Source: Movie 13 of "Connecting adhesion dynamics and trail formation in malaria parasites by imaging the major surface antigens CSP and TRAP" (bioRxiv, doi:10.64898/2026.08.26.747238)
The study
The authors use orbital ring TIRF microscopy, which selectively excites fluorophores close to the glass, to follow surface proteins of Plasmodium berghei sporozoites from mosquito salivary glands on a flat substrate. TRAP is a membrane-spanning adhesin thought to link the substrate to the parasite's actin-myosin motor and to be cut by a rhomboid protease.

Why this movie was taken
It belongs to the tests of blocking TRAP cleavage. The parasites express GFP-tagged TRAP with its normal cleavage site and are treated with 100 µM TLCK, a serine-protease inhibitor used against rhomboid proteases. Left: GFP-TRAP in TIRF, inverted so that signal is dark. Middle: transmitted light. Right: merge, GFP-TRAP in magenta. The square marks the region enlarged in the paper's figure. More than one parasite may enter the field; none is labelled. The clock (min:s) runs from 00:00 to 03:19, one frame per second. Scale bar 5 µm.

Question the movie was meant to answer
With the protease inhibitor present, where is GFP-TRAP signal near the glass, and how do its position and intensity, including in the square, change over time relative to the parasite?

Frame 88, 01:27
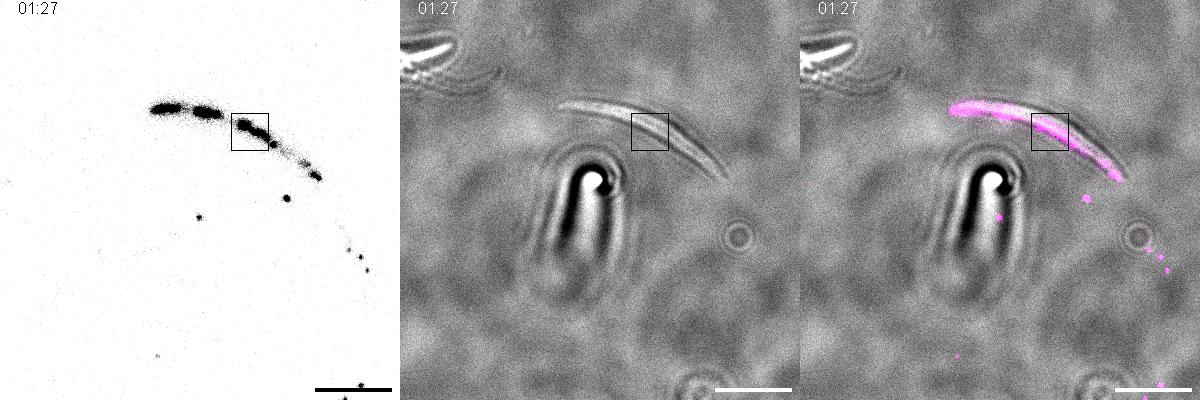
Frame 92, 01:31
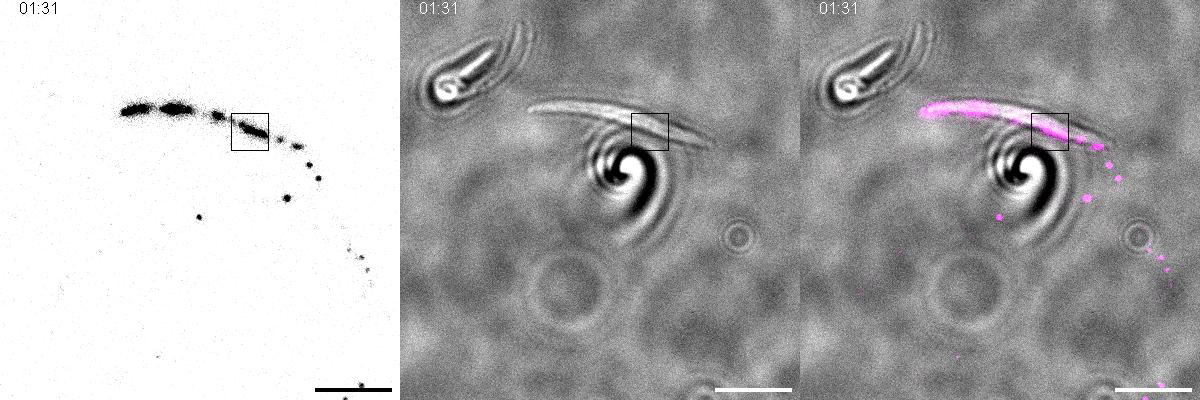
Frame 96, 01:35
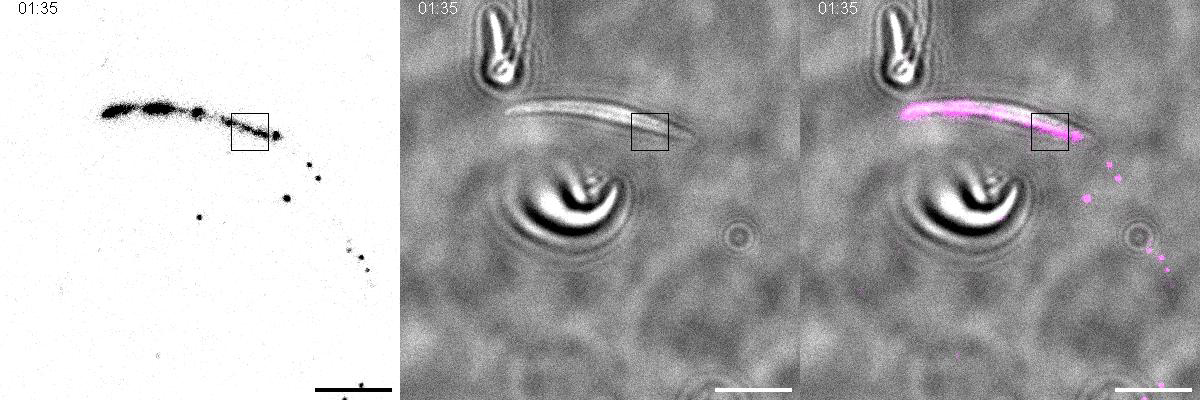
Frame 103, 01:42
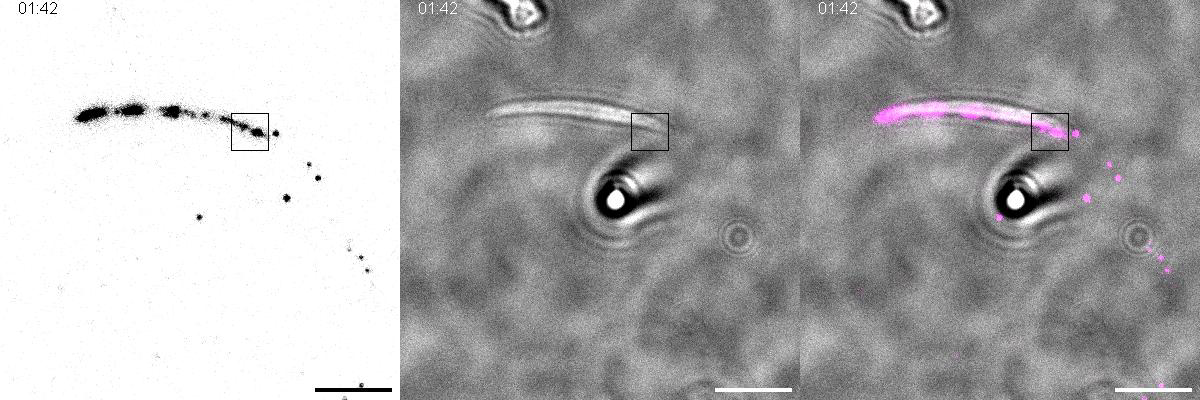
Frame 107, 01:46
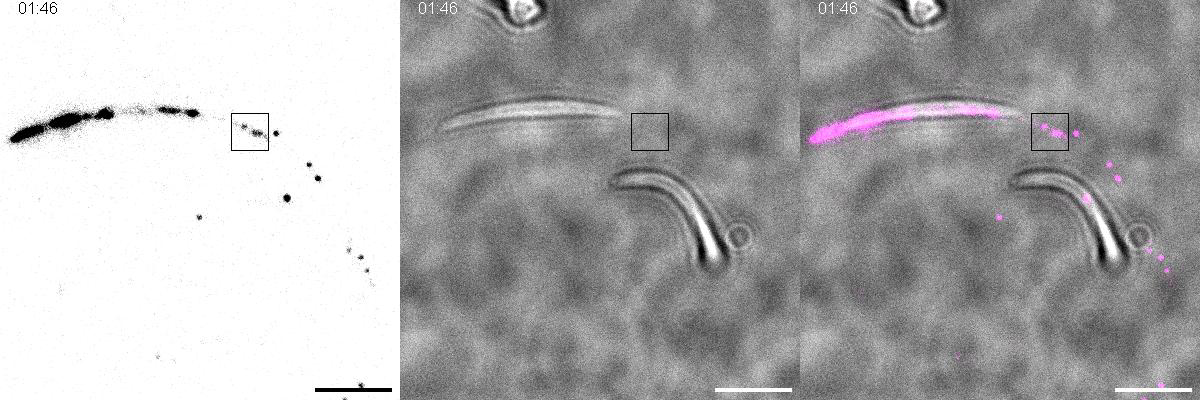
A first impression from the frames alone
Travelling TRAP patches split at a similar mid-body position into a moving piece and an anchored piece. On both passes a patch becomes two-lobed, its front lobe moves on with the cell and its rear lobe stays on the glass. Both splits occur roughly 6-7 µm behind the tip by my rough measurement, near mid-body. The patches nearer the tip mostly keep travelling. This suggests that TRAP may change from carried to gripping at a particular body region, possibly where stored TRAP is exposed or where the curved underside sits closest to the glass. With two events this could be chance.

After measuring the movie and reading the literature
TRAP patches overtake fixed deposits, not split
What looks like a patch of the adhesin TRAP splitting under the middle of a gliding malaria parasite is, in both of the two events seen, best explained as a fluorescent band that keeps its place in the parasite passing over a TRAP deposit that was already fixed to the glass.

What could not be tested comes first. The movie cannot show when a site first grips the glass, because the bright tip overlies it, nor whether moving bands are internal TRAP stores or zones of close contact. The display is clipped: 22-60% of pixels at the sites are saturated in the frames tested. Small transfers of TRAP are not excluded.

The first reader saw a TRAP patch split beneath the middle of a gliding sporozoite, twice. The two-lobed separation is real in 2 of 2 events. What came before shows that no patch needs to have divided.

I straightened each glide path and plotted GFP-TRAP against position and time. Some traces keep a constant distance from the tip; others stay on the glass. Each 'split' is a moving band emerging from a fixed trace that it has just crossed.

In 2 of 2 events the moving lobe was already a distinct band about 6.3 um behind the tip before it reached the site. In 2 of 2, signal at the site began when the tip was over it, about 15 s before separation. In 2 of 2, the dark gap ahead of the band lit up over the site before the band arrived: 8-38 to 123 on pass 1, 40-44 to 142 on pass 2. A sum of cell-fixed and glass-fixed signals predicted held-out crossing frames with R2 0.839 and 0.808, against 0.646 and 0.733 for cell-fixed signal alone.

Not everything fits neatly. The pass-2 gain is small, the pass-2 gap also reads 83 at frame 152, and the band's integrated signal falls after crossing on pass 1, though it later recovers.

The repeated 6-7 um is the address of one persistent band. The passes are probably one parasite: band profiles on three stretches match at 0.84-0.85, and match the cells in Movies 6 and 7 at 0.20 or less. Yet those two cells match each other at 0.78, so this is not proof. The two events should not be counted as independent.

In Movies 6 and 7, 7 of 7 measured sites lit up with the tip 0.3-1.4 um ahead, and cell-fixed bands crossed fixed sites. Both are untreated; no second TLCK cell was measured. Movie 15 is the same recording as Movie 13.

The source paper already separates the two kinds of signal (Fig 4), and Fig S6A draws internal stores above a site's intensity trace. Fig 5F shows this square with two lobes. It reports no mid-body transition. What remains is a persistent multi-band pattern, probably in one cell.

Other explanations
Carried TRAP becomes gripping at mid-body (first reader), about 4%. For: two-lobed separation at 6.3 um, 2 of 2. Against: site signal predates it and the band continues at a constant distance, 2 of 2; 7 of 7 sites in Movies 6 and 7 light up near the tip.
A little TRAP is added to an older site as the band passes, about 8% and compatible with superposition. For: band integral on pass 1 falls from 111-130 to 75-95 after crossing. Against: it recovers to 121-138, and pass 2 shows no clear fall. Clipping prevents exclusion.
The stationary lobe is only a zone of close contact, about 2%. Against: signal remains after the cell leaves, 2 of 2 (39-59 in frames 105-111; 42-64 in 169-175). Deposited membrane carrying TRAP, the paper's proposal, is compatible.
The cell-fixed bands reflect cell height rather than stored TRAP: not testable with one label; it would not change the verdict.
Chance agreement in two different cells: about 15% that the cells differ; the superposition reading does not need one cell.

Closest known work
Nearest: the source preprint (10.64898/2026.08.26.747238, opened). Same: cell-fixed stores, substrate-fixed sites, and store-over-site overlap (Figs 4C, S6A). Differs: it does not analyse the overtaking at 6.3 um or the band set.
PMC12583564 (passages opened): describes, citing Munter 2009, adhesion sites that form at the front, grow and disassemble at the rear by reflection interference microscopy; no TRAP label in the passages read.
PMC3406075 (passages opened): TRAP cleavage, TLCK, rear sticking in cleavage mutants; no tracking of single TRAP patches in the passages read.
PMC12884444 (search result only, not opened): traction forces.
Left as new: only a persistent multi-band pattern, probably in one cell.

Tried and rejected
Tip dwell as the cause of large deposits: the two big deposits coincide with pauses, but other slow stretches left little (pass 1 at 19.5-20.5 um: 9 frames, 0.8-2.5). Not claimed.
Profile match as proof of one cell: weakened, because Movies 6 and 7 also match each other at 0.78.
Band loss as evidence of TRAP transfer: inconclusive.
First registration of Movies 13 and 15 failed unsmoothed (0.16-0.19); smoothing gave 0.999 (mismatched-time control 0.47).

